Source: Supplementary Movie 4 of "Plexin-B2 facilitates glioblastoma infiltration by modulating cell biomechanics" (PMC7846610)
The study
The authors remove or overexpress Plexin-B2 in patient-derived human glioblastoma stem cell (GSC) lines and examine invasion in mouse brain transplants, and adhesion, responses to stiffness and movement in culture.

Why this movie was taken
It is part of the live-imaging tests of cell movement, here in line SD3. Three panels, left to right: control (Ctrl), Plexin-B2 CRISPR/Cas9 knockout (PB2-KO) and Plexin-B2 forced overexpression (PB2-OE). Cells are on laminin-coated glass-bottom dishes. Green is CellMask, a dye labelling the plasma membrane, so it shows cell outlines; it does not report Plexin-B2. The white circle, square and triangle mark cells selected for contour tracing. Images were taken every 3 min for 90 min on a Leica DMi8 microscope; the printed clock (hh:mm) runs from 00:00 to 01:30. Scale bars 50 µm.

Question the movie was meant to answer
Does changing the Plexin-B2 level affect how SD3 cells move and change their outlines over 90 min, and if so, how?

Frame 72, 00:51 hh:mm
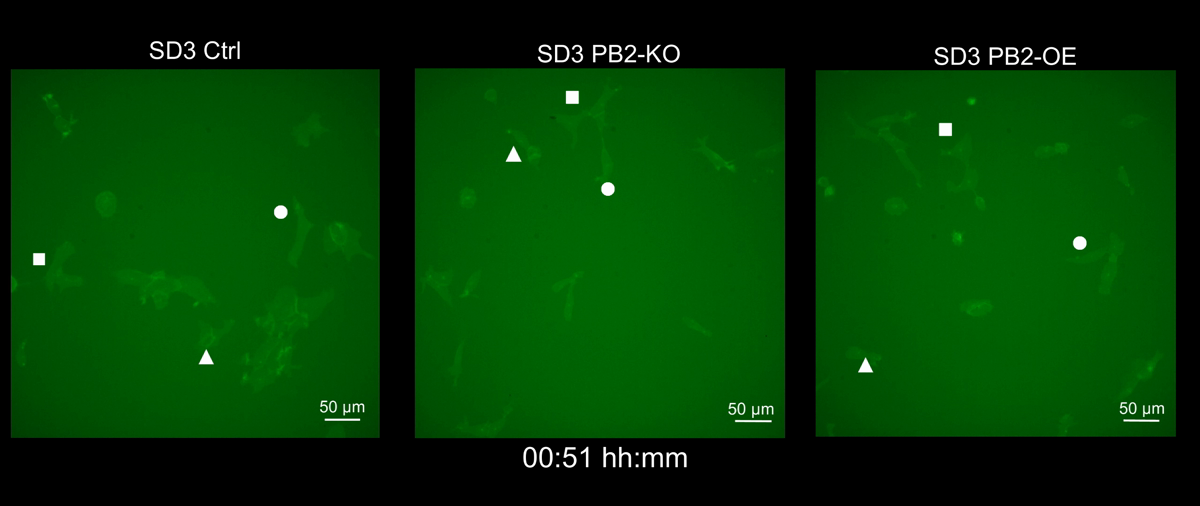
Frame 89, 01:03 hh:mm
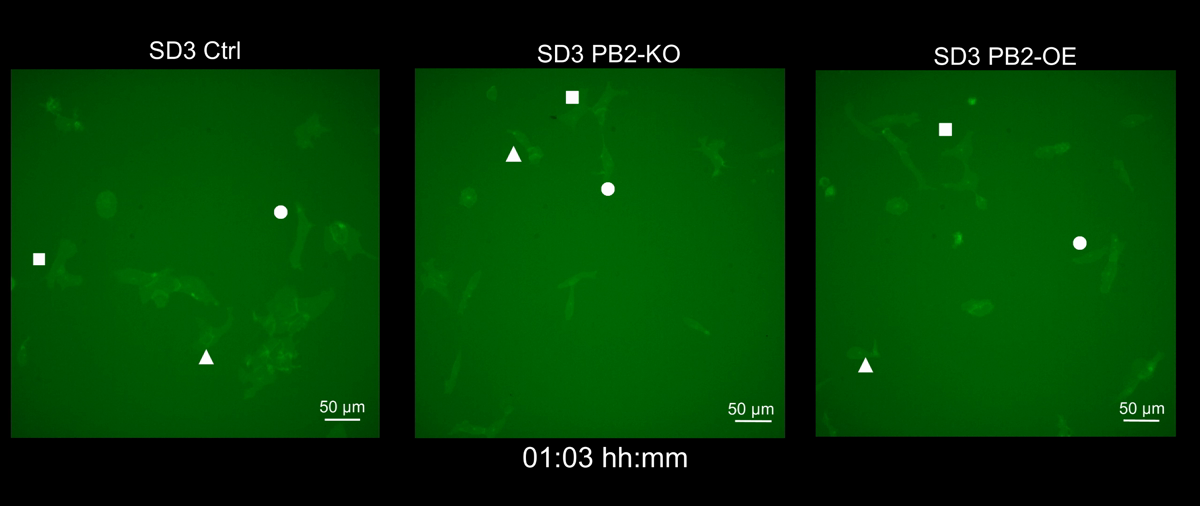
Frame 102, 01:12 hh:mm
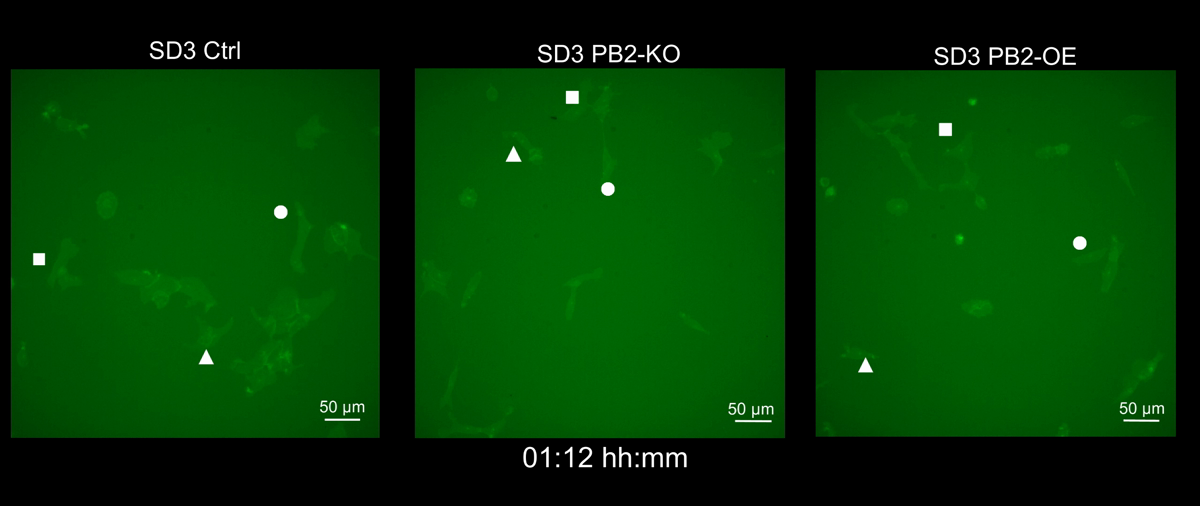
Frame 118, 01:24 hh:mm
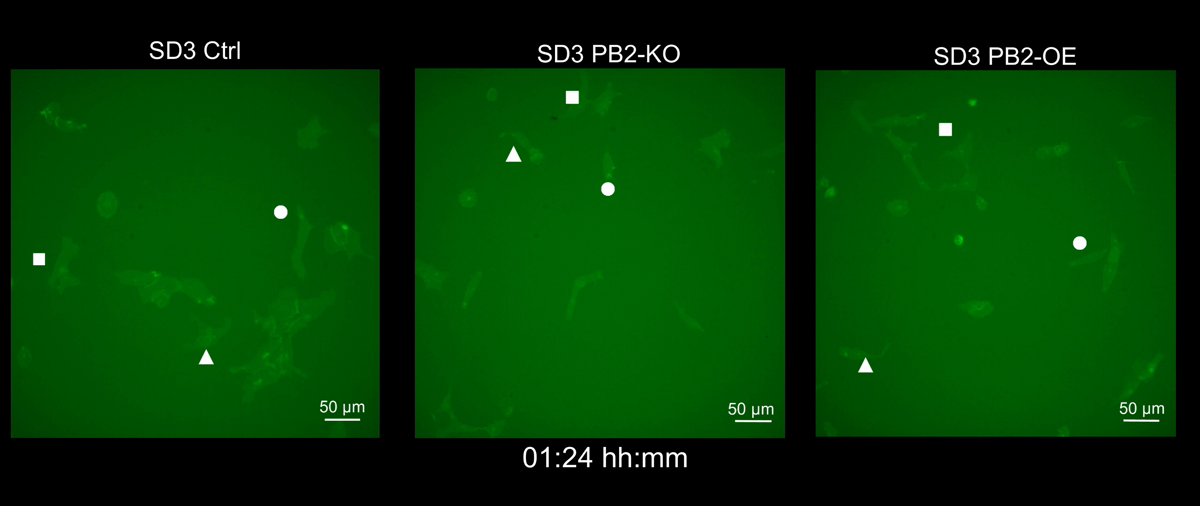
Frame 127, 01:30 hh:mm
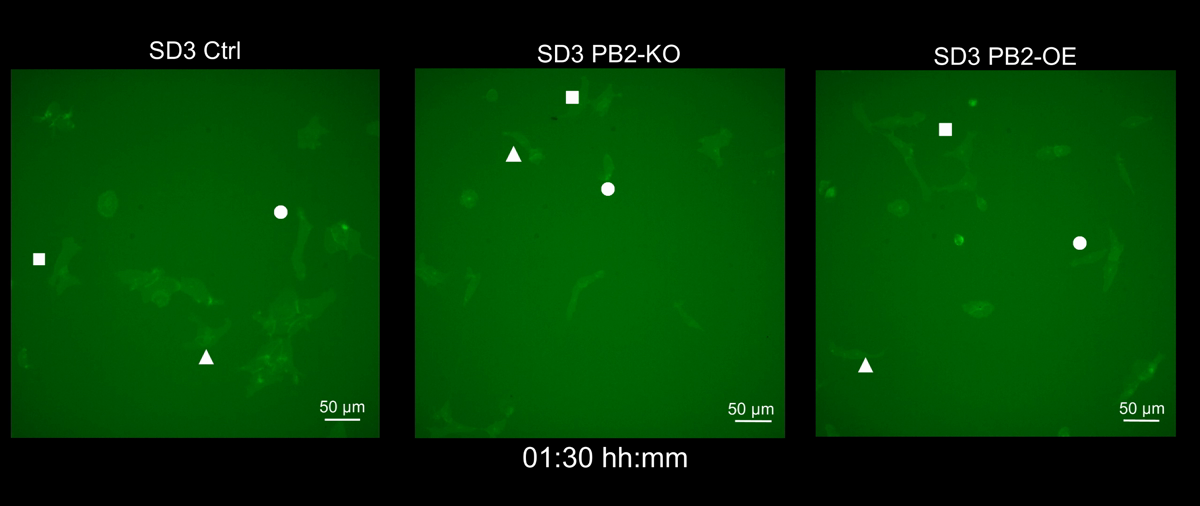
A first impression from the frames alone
The freed knockout cell travels directly to another cell group. Seen: after its link parts by about 00:42 the cell keeps one heading for over half an hour and arrives at the lower group, while most bodies in all panels hardly travel. Inference: the persistent route could follow a soluble cue, a previous laminin or membrane track, an unresolved filament, or simply the cell's own polarity axis, with the group there by chance. It is also the largest displacement in the movie, which sits awkwardly with the caption's claim of static locomotion in knockout cells.

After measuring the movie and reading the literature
One fast knockout cell, no evidence of homing
One Plexin-B2 knockout cell parted from its neighbour and ran almost straight for about 63 µm in 33 minutes, but it was aimed to one side of the group it met, and most other cells that parted from a neighbour did not run.

What cannot be tested comes first. There is one such cell, so headings of freed cells cannot be compared with bearings to neighbours, and nothing in the movie reports adhesion, force, laminin or a soluble cue. The cause is inference.

What is seen is half of the claim. In the SD3 knockout panel a neck between two cells thins from 8 to 2 pixels and parts by 39 min. The lower cell then goes 63 µm in 33 min, straightness 0.99, and touches the lower group at 72-75 min. Drift is negligible. Among bodies that could be followed it has the largest run; the nearest were cropped control bodies at 32-35 µm, with poor straightness.

The cell did not travel directly to the group. Its heading was 9-13 degrees left of vertical, the visible group 22-37 degrees right, and its line would have passed about 26-34 µm to the left of the group. The group then spread about 40 µm into its lane. The group runs out of the frame, so attraction is not excluded, but it has no positive evidence. A faint trail lies behind the cell, none is visible ahead before it comes near.

Did breaking the link set off the run? The front advanced at 1.2 µm/min before release and 1.8 after, which fits. The counts speak against a rule: of about 37 usable pieces after a split in two membrane movies, 1 ran more than 26 µm; in SD3 KO it was 1 of 9, and the marked circle cell in the same panel parted and went 8 µm in 27 min. In the SD2 nuclear movie 1 of 72 KO tracks, with no neighbouring nucleus at hand, sat still and then ran straight for 45 µm in 33 min. An SD2 control cell parted and moved straight too, slowly. So a rare run along the cell's own axis is the best account, with release as a possible contributor.

The paper does not mention this cell; Supplementary Fig. 6e traces three others. Its claim rests on means, and Fig. 5b shows SD3 knockout outliers near 40 and 49 µm, so the run conflicts with the word 'static' and not with the statistics. My nuclear tracks neither reproduce nor test that mean. Rare fast, straight bursts among static glioblastoma cells are already described in tissue slices (PMC6301947). What is left as new is their occurrence in a Plexin-B2 knockout: one cell here and one SD2 nucleus.

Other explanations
(a) Link release or mutual repulsion drives the run (about 12%). For: the first step after separation is the largest, 7.4 px; the partner moved up and left. Against: about 36 of 37 split pieces did not run, including the KO circle cell. (b) Attraction by the lower group (about 6%). For: they meet, and the group extends into the lane. Against: heading misses the visible group by over 30 deg at release and does not turn to it before contact. Hidden cells below the frame cannot be excluded. (c) Track or filament ahead (about 4%). Against: contrast on the path over 0-30 min is 0.0-0.3, inside control lanes (-0.6 to 0.5), while the trail behind reads about 2. Laminin or unstained tracks were not imaged. (d) Daughters pulling apart after division (about 2%): no division filmed. (e) Artefact (about 1%): drift small, path smooth.

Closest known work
Nearest, PMC6301947 (opened passages): human glioblastoma slices, pause-and-burst movement, speeds with a fast tail, long direct paths past stationary cells, speed correlated with directionality. Same: a rare fast straight run among static cells. Differs: slice tissue, no Plexin-B2 change. Left as new: only that such a run occurs in a Plexin-B2 knockout, in 1 cell here and 1 SD2 nucleus. PMC4398973 (opened passages): fly hemocytes, tension release at separation; seconds scale, different cells. PMC5482063 (opened passages): Plexin-B1 needed for contact repulsion in osteoblasts; other receptor. PMC5863766 (abstract only): rear-driven start of migration. PMC7846610: source, opened.

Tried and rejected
Drift or splicing: rejected. High-pass filtering failed at the panel edge; replaced by a polynomial background. Homing by heading against bearing: rejected for the visible group. Track ahead: not found. Release always gives a run: rejected. Run needs a release: doubtful. KO cells faster in general: not supported. SD3 nuclei, best 33-min runs 27 Ctrl, 16 KO, 29 µm OE, but my medians of best runs were 4.7, 7.7, 12.9 µm, and for SD2 7.2, 9.4, 6.3: these do not reproduce the paper's lower KO mean, but they are best windows of automatic tracks in one field each, with crowded nuclei dropped, so they do not test it. In a check two extra time points were detected (33, not 31), so its windows are slightly short; the 45 µm run lies where the spacing is regular. The split search misses the SD2 Ctrl square cell, because the printed marker merges with it.

